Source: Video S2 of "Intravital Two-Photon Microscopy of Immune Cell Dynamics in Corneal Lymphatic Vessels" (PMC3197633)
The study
The authors place sutures in the corneas of female Balb/C mice, which makes blood and lymphatic vessels grow into this normally vessel-free tissue. About two weeks later they image the cornea of the living, anaesthetised, ventilated mouse by two-photon microscopy, with the eye held by a clamp.

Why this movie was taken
It is a time series of one image plane in a sutured cornea containing lymphatic vessels. Green (500–580 nm) detects an Alexa 488-labelled antibody against LYVE-1, a lymphatic vessel marker, injected into the corneal stroma 24 h earlier. Red (450–500 nm) is natural autofluorescence of cells, including immune cells; blue (380–450 nm) is mainly collagen. Some cells autofluoresce in all channels and look yellow-white. Overlays added by the authors: arrows mark cells with long dendrites, red spheres mark selected tracked cells, and grey lines relate to their tracks. Single panel, one image every 13.4 s, about 15 min by the printed clock. Scale bar 50 µm.

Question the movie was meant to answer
What do the cells in the corneal stroma do over time, near the lymphatic vessels and away from them?

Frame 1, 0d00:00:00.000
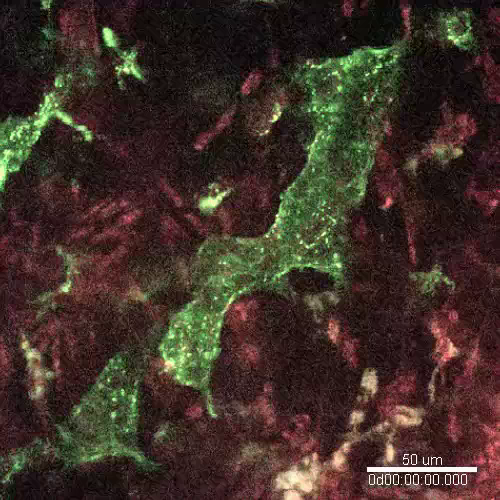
The corneal stroma, normally free of vessels, has been invaded by lymphatics after two weeks of suture-driven inflammation. In other work on this model, recruited macrophages supply VEGF-C and VEGF-A, which drive lymphatic sprouts inward from the limbus. Such capillaries take up fluid and carry antigen-presenting cells to lymph nodes, so the movie asks which stromal cells migrate, and whether being near a vessel changes their behaviour.

LYVE-1 labelling shows a lymphatic about 30 µm wide, with the irregular calibre and bent course typical of lymphatic capillaries. Its endothelium draws out a thin process at its lower end, possibly a sprout, and borders a small unlabelled gap that may be stroma enclosed by a vessel loop. Separate LYVE-1-positive segments nearby may join it outside this plane. The label's bright puncta could be receptor clusters or antibody internalised over 24 h.

Around the vessel lie autofluorescent cells, some rounded and some elongated, probably a mix of leukocytes and keratocytes. Small, isolated cells with strong LYVE-1-channel signal are probably macrophages, which can express LYVE-1 or ingest antibody, while pale cells that fluoresce in all channels include some with long, dendrite-like processes. One frame cannot yet show which cells are motile.

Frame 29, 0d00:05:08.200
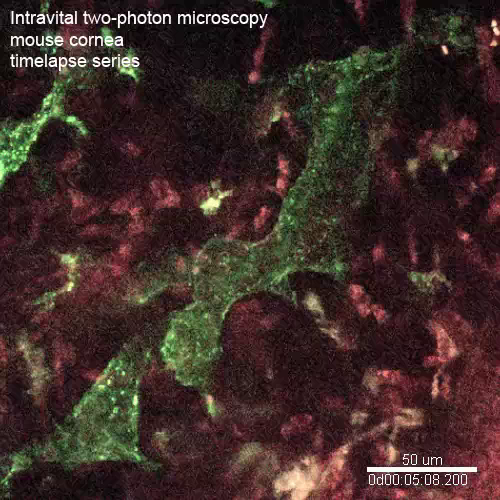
The stroma contains at least two behaviours: small autofluorescent cells crawl, while most pale, branched cells hold their ground. Beside the vessel's lower flank, what appears to be one small cell advances about 25 µm from about 1:47 onward, moving past the notch in the vessel and changing from rounded to elongated. That is roughly 8 µm/min, typical of amoeboid leukocytes driven by actin and myosin, and too fast for resident keratocytes. From about 2:40, similar cells gather along the opposite margin, some lengthening beside the endothelium. They could be following vessel-derived chemokines such as CCL21 or simply the matrix along the wall; none clearly enters the lumen.

The branched cell in the vessel's bend keeps its body in place while its processes vary, as expected of a resident antigen-presenting cell sampling its surroundings. The vessel keeps its course; a side branch visible by 1:07 probably came into focus rather than grew. The unlabelled gap now looks like an open notch, weakening the earlier loop interpretation.

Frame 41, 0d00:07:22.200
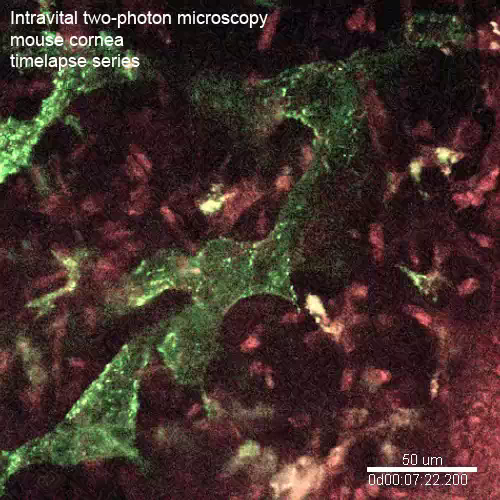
The stroma's cells keep sorting into crawlers and stayers, but the crawlers also pause. Beside the trunk, on the side of the unlabelled notch, one small autofluorescent cell stays within a few micrometres for over two minutes, lengthening along the wall from about 6:15. Just below, a clump of cells loosens into separate cells without travelling far. Stop-and-go movement is common in tissue leukocytes and could reflect adhesion or local cues; proximity to the lymphatic alone evidently does not keep them moving.

The pale branched cells remain anchored. One, away from the vessel, shows a longer process toward it, consistent with probing, though sharper focus may contribute.

The trunk loses LYVE-1 signal along one flank, mostly after 6:55, while neighbouring segments broaden. Endothelium would not remodel this fast, so the optical section has probably shifted in depth. The same shift could explain cells appearing in the bay beneath the vessel, and it means the earlier 30 µm width described only one slice.

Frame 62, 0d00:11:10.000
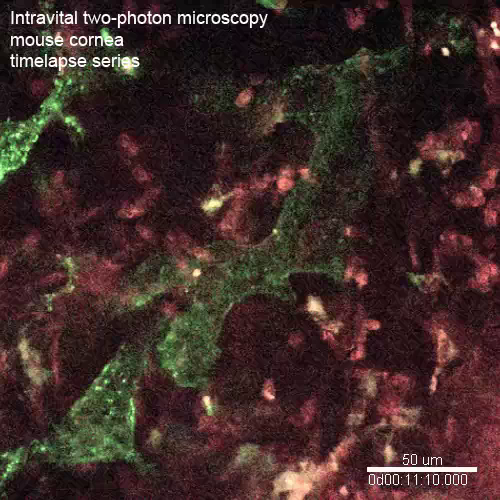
The inflamed stroma still carries real travel beneath an apparent shuffle. Between the pale cell at the notch and the branched cells farther from the vessel, small autofluorescent cells change shape and partners: one creeps roughly 10 µm toward the notch, near 3 µm/min, while its neighbours hold. Farther below the notch, another crawls up to join them, covering about 21 µm between 8:29 and 10:16, near 12 µm/min. Fast arrivals that then linger fit leukocytes probing locally, perhaps held by adhesion or contact with resident cells. Beside the trunk, rounded cells still pause. None demonstrably enters the lumen.

The pale branched cells remain anchored. The process previously reaching toward the vessel is short and dim by 11:10, but the whole cell dims with it, so a move out of focus explains this better than retraction.

The trunk loses LYVE-1 puncta and looks smoother, whereas the separate neighbouring lymphatic stays bright and punctate. A further depth shift explains this better than receptor loss or uniform bleaching, and also limits any claim that cells are newly gathering.

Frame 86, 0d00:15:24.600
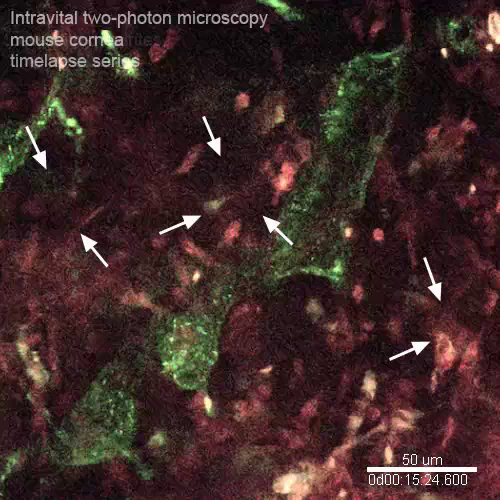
The stroma's two behaviours hold through to about 14:44: small autofluorescent cells keep changing shape and place, while branched cells stay put. Around the pale cell at the notch, most small neighbours rearrange without dispersing, but one leaves: between about 12:30 and 13:50 it travels some 16 µm, near 12 µm/min, to the lymphatic's edge, where no entry is shown. In the vessel's bend, rounded cells thicken into a group against the wall. Such lingering suggests local contact or adhesion, though random probing in a crowded matrix could look similar.

The branched cells marked by the authors' arrows fit sentinel antigen-presenting cells: the one farther from the vessel keeps its body and tail in place throughout, though its body dims for a time, and the one in the bend also remains, dimmer at 15:24.

The trunk's LYVE-1 puncta return and fade before 14:44, so their earlier loss was not lasting. By 15:24 it shows bright walls around a darker interior, probably a lumen exposed as the section shifts in depth over tens of seconds rather than remodelling. Cells missing then cannot be counted as having migrated.

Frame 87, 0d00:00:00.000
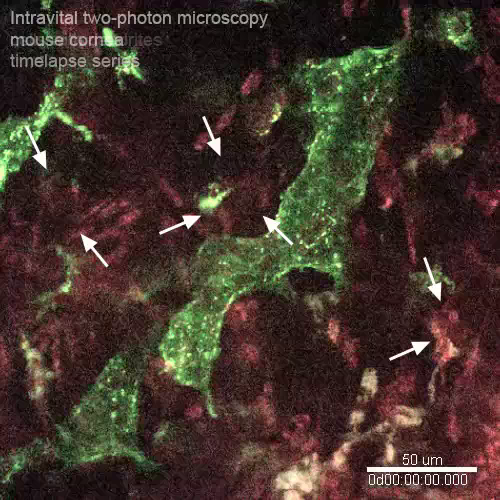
The clock has returned to zero, so the authors are replaying the sequence and the stroma has not abruptly recovered. Set against 15:24, this starting state shows what lasted about 15 minutes: the lymphatic's course and the cluster of pale, branched cells away from it, as expected of endothelium and resident cells.

The small autofluorescent cells hold no such pattern. At the start, the vessel's flank in the bend lacks the cell clump seen there at 15:24, and the opposite flank lacks the two compact, rounded cells. Migration probably contributes, but these endpoints cannot separate it from the depth shift, which replaced the punctate endothelial sheet with outlined walls.

The arrowed cell in the bend keeps its position, and its processes are short here. Several arrows point beyond any visible process, so they may mark where dendrites reach at other times.

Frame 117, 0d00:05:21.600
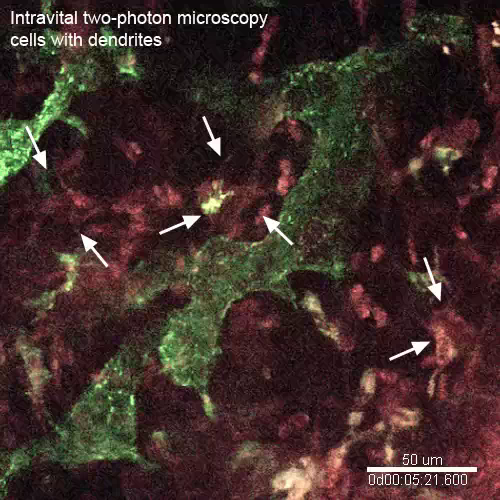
The replayed interval shows why an antigen-presenting cell can sample tissue without migrating: the branched cell in the vessel's bend keeps its body within a few micrometres while its short processes change. At 0:00 they are blurred together. They fan out by 0:53, one projects farther away from the vessel around 2:40, and by 5:21 they are stubby and knobbed. Actin-driven probing would look like this, though the thinnest tips may also slip in and out of focus. The pale cell at the notch also stays anchored but lengthens from a broad patch to a slanted spindle.

Small crawlers pass these resident cells. One enters view in the bend by 2:40, and by 4:28 an elongated cell lies beside the endothelium. No lasting contact with the branched cell is evident.

The branched cell away from the vessel keeps its tail, with a fainter second strand beside it. The arrows also mark real, very thin dendrites: a faint straight process lies beside the bend's upper arrow from about 1:07 to 2:40, and curved ones leave a dim cell near the neighbouring lymphatic. They fade around 4:28, probably through focus. Dim cells with long processes therefore share this stroma with the brighter, stubby ones.

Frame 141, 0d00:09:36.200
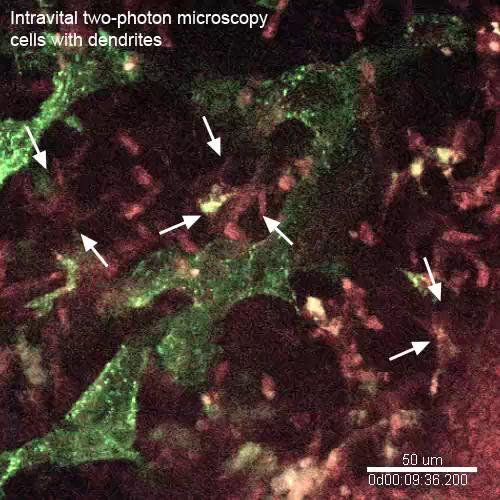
The branched cells stay anchored while crawlers stream past them, so some apparent dendrites are overlaid by neighbours passing by. The arrowed cell away from the vessel shows this: its tail already has a fainter second strand, and from 5:48 to 6:42 a small cell lies over that strand and thickens it. By 8:56 only one slender tail remains, after the small cell has moved on and the strand has withdrawn or lost focus. The body fades at 7:22 and partly returns by 8:02, more likely through focus than retraction. A nearby cell with LYVE-1-channel signal keeps a pointed process toward the vessel from about 6:00 on.

At the notch, small neighbours bunch, separate and realign within tens of micrometres, while the pale cell becomes brighter and more compact. In the bend, rounded cells replace the elongated one beside the endothelium as early as 5:48, either by rounding up or by arrival of others.

The possible sprout noted earlier is less certain. Its upper part is already a pale, cell-like body fluorescing in all channels at 5:21, and by 9:36 it is separated from the LYVE-1-positive wall. It may be a LYVE-1-positive cell lying against the vessel, though the dimming bulge means a depth shift could hide a connection.

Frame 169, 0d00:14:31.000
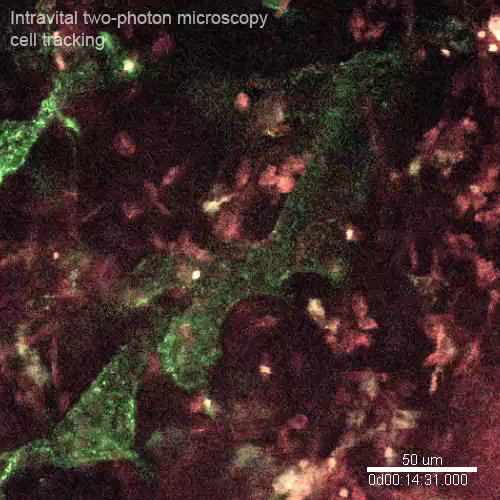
Small autofluorescent cells gather against the lymphatic in its bend. Two rounded cells lie there at 9:36, and by 12:57–13:37 there is a tight group of about four or five. LYVE-1 puncta and the small gap in the wall look much the same at these times, so the plane is comparable and local accumulation is now better supported than the earlier endpoint comparison allowed. Adhesion or chemokine held by the vessel could retain them, but no entry is shown.

Two compact, bright bodies contrast with the crawlers. One near the side branch is already present at 9:36; the other, on the trunk's flank above the notch, is faint at 10:03 and bright by 11:23. Both stay within about 2 µm through 14:31 and may be arrested, rounded or dying cells.

The bend's branched cell keeps its body and a slender process pointing toward the vessel, while its short processes fade, consistent with sampling or focus. The arrowed cell away from the vessel keeps its tail.

By 14:31 another depth shift smooths the trunk. An autofluorescent patch overlaps the vessel's lower bulge, but one plane cannot place it inside the lumen.

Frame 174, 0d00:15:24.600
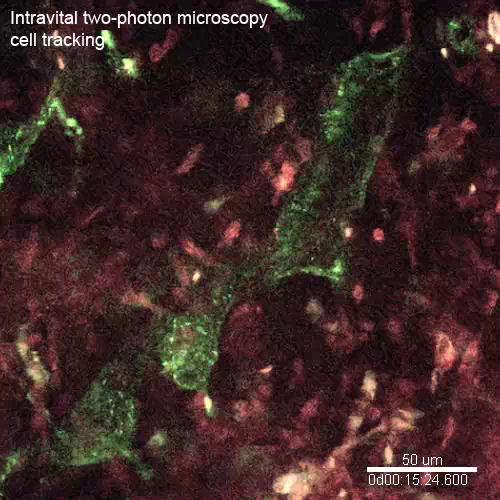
One small autofluorescent cell crawls from the cluster beside the notch toward the lymphatic's lower corner. Already separating at 14:31, it advances about 6 µm by 15:11, then nearly stops as it shortens into a compact shape. The pale cell next to it does not move, so whole-tissue drift cannot explain this. Near 9 µm/min, the speed suits amoeboid leukocyte crawling. It may be following vessel cues, but it stops short of the wall and does not enter.

Most other changes reflect depth. From 14:57 the trunk's walls and notch edge sharpen around a darker interior, so the shift behind the 15:24 view took tens of seconds. As it proceeds, the bend's clump thins and a rounded cell appears beside the trunk without a visible approach; neither shows departure or arrival.

The compact body at the vessel edge stays put, as does the branched cell's tail. The patch in the lower bulge persists, now ringed by LYVE-1 puncta, making a luminal cell more plausible but unproven.

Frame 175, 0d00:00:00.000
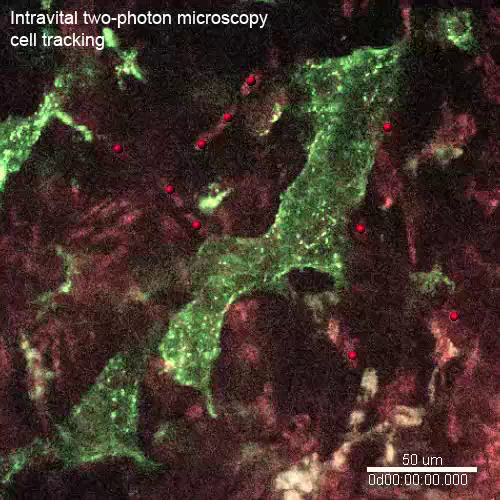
The sequence restarts, so nothing in the stroma has reverted; what is new is that the authors have chosen ten small autofluorescent cells to follow, leaving the pale branched cells unmarked. Their selection matches the crawlers described earlier. Two flank the trunk within roughly 10 µm of its LYVE-1-positive wall, several lie in the stroma between the trunk and the neighbouring lymphatic, and two lie farther away below the notch and beside a branched cell, so motility can be compared by distance from a vessel.

Several marked cells are already elongated, suggesting polarisation for crawling, though shape alone does not show movement. None touches the bend's wall, where the clump lies at 15:24; if tracks lead there, migration rather than a depth shift would explain it.

The thin process at the lower bulge is LYVE-1-positive and continuous with the wall in this plane, so the separation at 9:36 could have been only a change of depth. A short sprout and a LYVE-1-positive cell pressed against the wall both remain possible.

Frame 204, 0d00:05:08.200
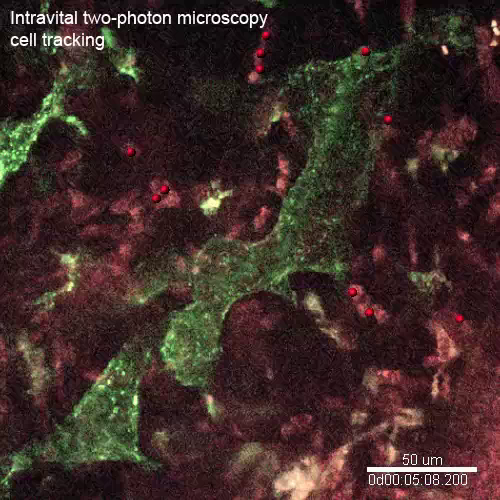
The tracked leukocyte-like cells crawl continuously but do not head toward the lymphatic as a group. Between the trunk and the neighbouring vessel, three cells travel in the same direction along a shared route. The rearmost covers about 43 µm (8 µm/min) and the leader about 22 µm, so their file shortens from roughly 37 to 16 µm. A common matrix path probably channels them, though cell-to-cell cues are possible. Another three converge by 2:27 from different directions; two stay together while the third moves off.

Along the trunk, one cell moves 36 µm toward its upper end and overlaps the LYVE-1 signal, which does not prove entry. Another, newly marked by 4:14, heads the same way, while one descends past the trunk's lower corner and nears a cell coming up from below the notch. The cell by the distant branched cell merely wanders. Thus speed shows no simple dependence on distance from a vessel. No marked track leads into the bend; the cells gathering there are unmarked.

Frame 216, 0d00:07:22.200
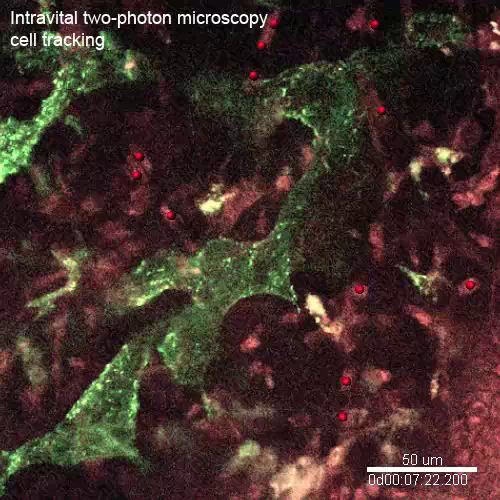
The tracked leukocyte-like cells meet, part and choose new directions, so their contacts look brief rather than stable. Of the pair between the lymphatics, one cell moves about 19 µm and slides alongside and past the cell that had left earlier, at some 5 µm separation, while the other departs about 10 µm the opposite way. Near the notch, two cells close to about 8 µm by 6:15, then only one stays marked; loss from the plane is as likely as fusion of tracks.

The cell overlapping the trunk's upper end continues steadily and emerges in stroma beyond the LYVE-1-positive wall. It most simply passed above or beneath the vessel, though one plane cannot exclude crossing it.

Crawling is intermittent. The three-cell file slows and stretches to about 25 µm as its last member stalls, whereas the distant wanderer sets off near 9 µm/min after 5:48. Two newly tracked cells below the notch move in parallel toward it at roughly 7–10 µm/min, probably along shared matrix or toward a local cue. Neither reaches the vessel.

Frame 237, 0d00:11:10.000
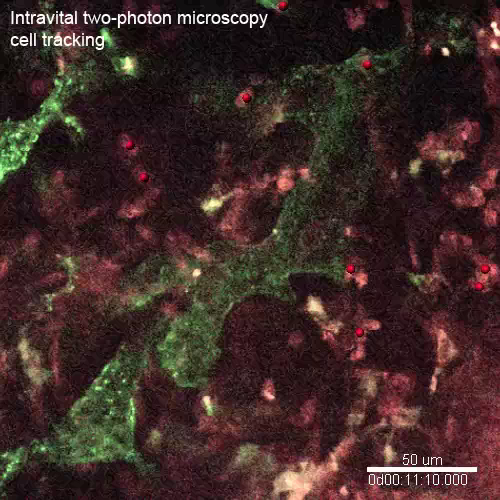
The tracked leukocyte-like cells arrive at meeting places and slow down there, so their pauses look local rather than set by distance from the lymphatic. Below the notch, the leading cell stalls from about 8:29 while its follower covers roughly 21 µm at 12 µm/min. They lie about 4 µm apart by 10:16, and only one remains marked at 11:10. The distant wanderer also slows, and a newly tracked cell passes the branched cell to settle about 9 µm from the wanderer. Contact, local chemokine or tight matrix could each brake them.

Near the vessel, the second cell climbing the trunk moves at about 8 µm/min until 9:49, then stalls over the LYVE-1 signal, where adhesion is possible but entry unproven. Another creeps about 10 µm to the trunk's lower corner, though the shifting plane blurs whether it touches. Between the lymphatics, the pair separates to about 16 µm and the file's last member turns back as its companions leave, so shared routes do not fix direction.

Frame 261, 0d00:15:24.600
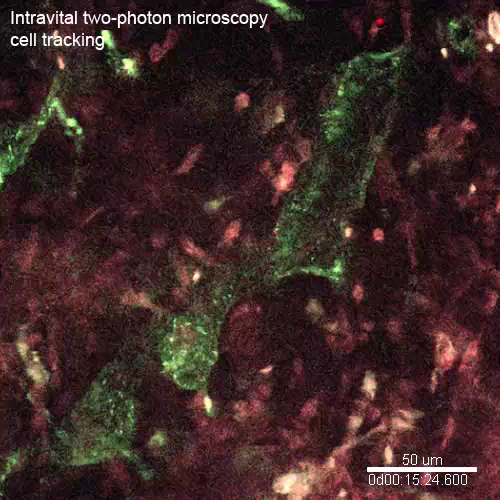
Tracked leukocyte-like cells that had stalled now set off again, so their pauses are temporary. The cell by the notch lingers until about 11:50, runs at about 14 µm/min until 13:24, then slows at the lymphatic's lower corner, creeping another 7–8 µm by 14:44. Another cell, already at that corner at 11:10, climbs about 9 µm along the trunk's flank before its track ends. Successive use of one site suggests a shared matrix path or a local vessel cue, but entry remains unproven.

The cell paused over the trunk's upper end moves beyond the LYVE-1 signal and finishes about 20 µm away in stroma, so any adhesion was brief; it most simply passed above or below the vessel.

Distance still does not set speed. By the distant branched cell, one of a pair leaves at about 14 µm/min while its partner barely moves, and the pair between the lymphatics stays almost still until 14:31. Tracks missing at 15:24 may reflect the depth shift rather than departures.

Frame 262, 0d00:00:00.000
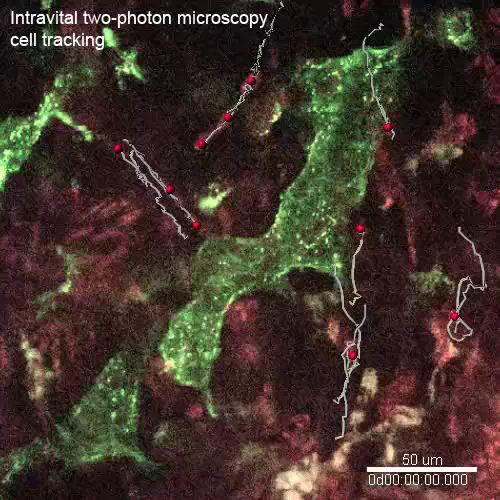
The sequence restarts with the authors' track lines drawn, so the lymphatic's full LYVE-1 pattern is again the starting view rather than a recovery. The tracks show that the small leukocyte-like cells use shared routes without converging on the vessel. The three-cell file follows one narrow path about 70 µm long, heading away between the lymphatics, while the other trio shuttles along a bundle of nearly parallel paths about 50 µm long, at roughly 60° to the first. In other work, corneal collagen lies in lamellae whose direction changes with depth, so the cells are probably guided along these layers, though following one another could add to it.

Below the notch, tracks cross and tangle before one reaches the trunk's lower corner, consistent with repeated local probing. The distant cell makes a small loop before leaving, combining search with travel. One drawn line crosses the trunk's upper end into stroma, and none shows lymphatic entry. None leads into the bend, so the tracks do not settle how its clump forms.

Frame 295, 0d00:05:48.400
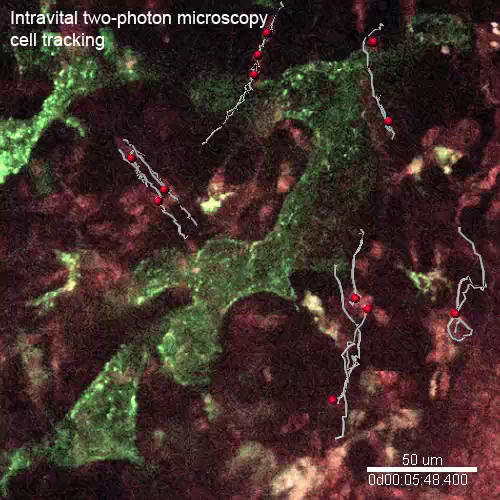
The leukocyte-like cells stay motile even where they make no net progress. By the distant branched cell, one completes its loop between 0:00 and 5:48, covering nearly 30 µm yet ending about 2 µm from its start. Such local search would look like resting if only endpoints were compared.

Meeting coincides with slowing. Below the notch, one cell descends while another climbs from about 1:47; both reach about 13 µm/min before they come within roughly 7 µm at 4:41, and both then slow. Contact inhibition or a shared local cue could explain this. Along the trunk, the second climber joins the first one's path minutes later, which favours a fixed matrix route over direct contact.

In the lymphatic's bend, an elongated cell and two rounded cells are present at 4:41 but absent at 0:00, although the notch and thin process look similar. Cells therefore probably began arriving within the first five minutes. Others are visible there at 5:48, but the plane has shifted by then, so a count would be less comparable.

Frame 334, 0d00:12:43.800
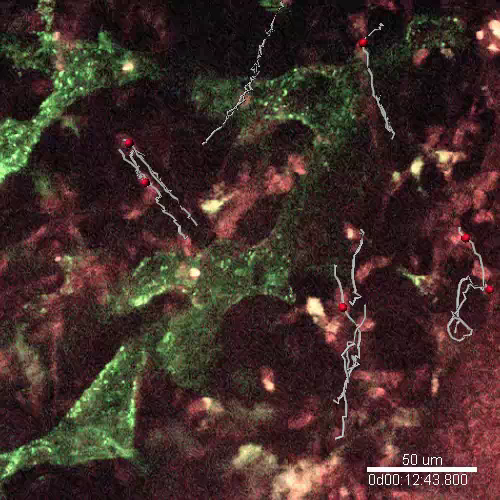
The leukocyte-like cells use their shared routes in both directions, which points to the matrix guiding the axis of travel rather than one attractant setting its direction. Between the lymphatics, one cell moves about 30 µm along the parallel bundle between 5:48 and 9:22 while another goes some 20 µm the opposite way. The first slides past a third cell at about 5 µm without stopping, slowing from near 19 to 5 µm/min only afterwards, so contact alone does not halt crawling, which weakens my last note's contact explanation.

By the distant branched cell, a second cell, marked from 7:35, roughly retraces the first one's route and settles beside it. The first, stalled for about three minutes, most simply is the one that leaves after 11:36, at about 15 µm/min, while the newcomer stays. Pausing therefore seems partly cell-intrinsic, though touching bodies leave their identities open.

Along the trunk, the climber slows around 9:49–11:10, then resumes. Below the notch, the remaining marked cell heads toward the lymphatic corner at roughly 9 µm/min. Neither shows entry, and the trunk's dimmer LYVE-1 signal by 12:43 again suggests a depth shift.

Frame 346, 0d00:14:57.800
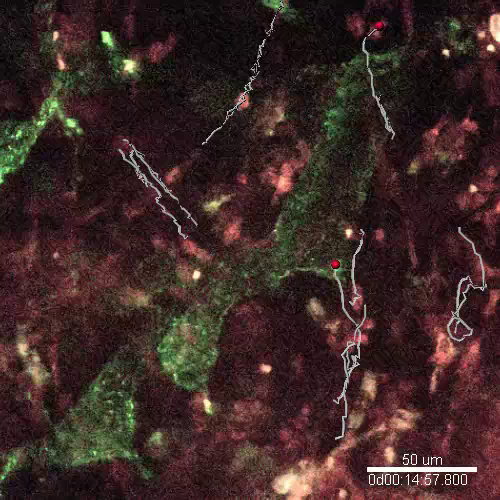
One leukocyte-like cell now reaches the lymphatic's lower corner by a fast run followed by a slow approach, as if its crawling changes state near the vessel. It covers about 12 µm between 12:43 and 13:24, roughly 17 µm/min, then only 3–4 µm by 14:17. By 14:57 its marker overlaps the LYVE-1-positive corner, so contact with endothelium is plausible. Adhesion or dense matrix around the wall could brake it; no entry is shown.

Slowing does not require a vessel, however. Between the lymphatics, the tracked pair moves less than about 3 µm through 14:31, staying about 20 µm apart, so sustained close contact is not what holds them. Beyond the trunk's upper end, the climber makes a short burst of about 6 µm between 13:50 and 14:17, then stops in stroma. Such bursts suggest switching of the cells' own actin machinery, modified by local surroundings.

From 14:31 a depth shift reshapes the LYVE-1 pattern, so lost markers do not show departure.

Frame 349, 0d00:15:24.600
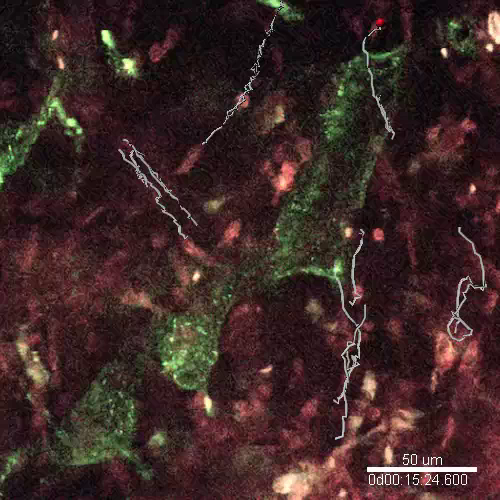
The tracked leukocyte-like cells end the movie mostly paused, and neither approach to the lymphatic ends in a demonstrable entry. At the lower corner, the arriving cell's marker disappears by 15:11. A LYVE-1-bright spot then sharpens there, but no distinct autofluorescent body shows whether the cell adhered, crossed or left the plane. Just below, an unmarked cell shifts about 3 µm as it compacts and has nearly stopped by 15:24, short of the wall. The climber likewise stays almost still, about 15 µm beyond the trunk's upper end.

There, a curved LYVE-1-positive wall comes into focus. This could be a blind tip, typical of initial lymphatics, or the vessel bending out of plane; either way the climber ends in stroma.

Between the lymphatics, an elongated, unmarked cell shifts up to 10 µm along the axis of the earlier file's route. That fits reuse of a matrix path, although the continuing depth shift may exaggerate its advance.

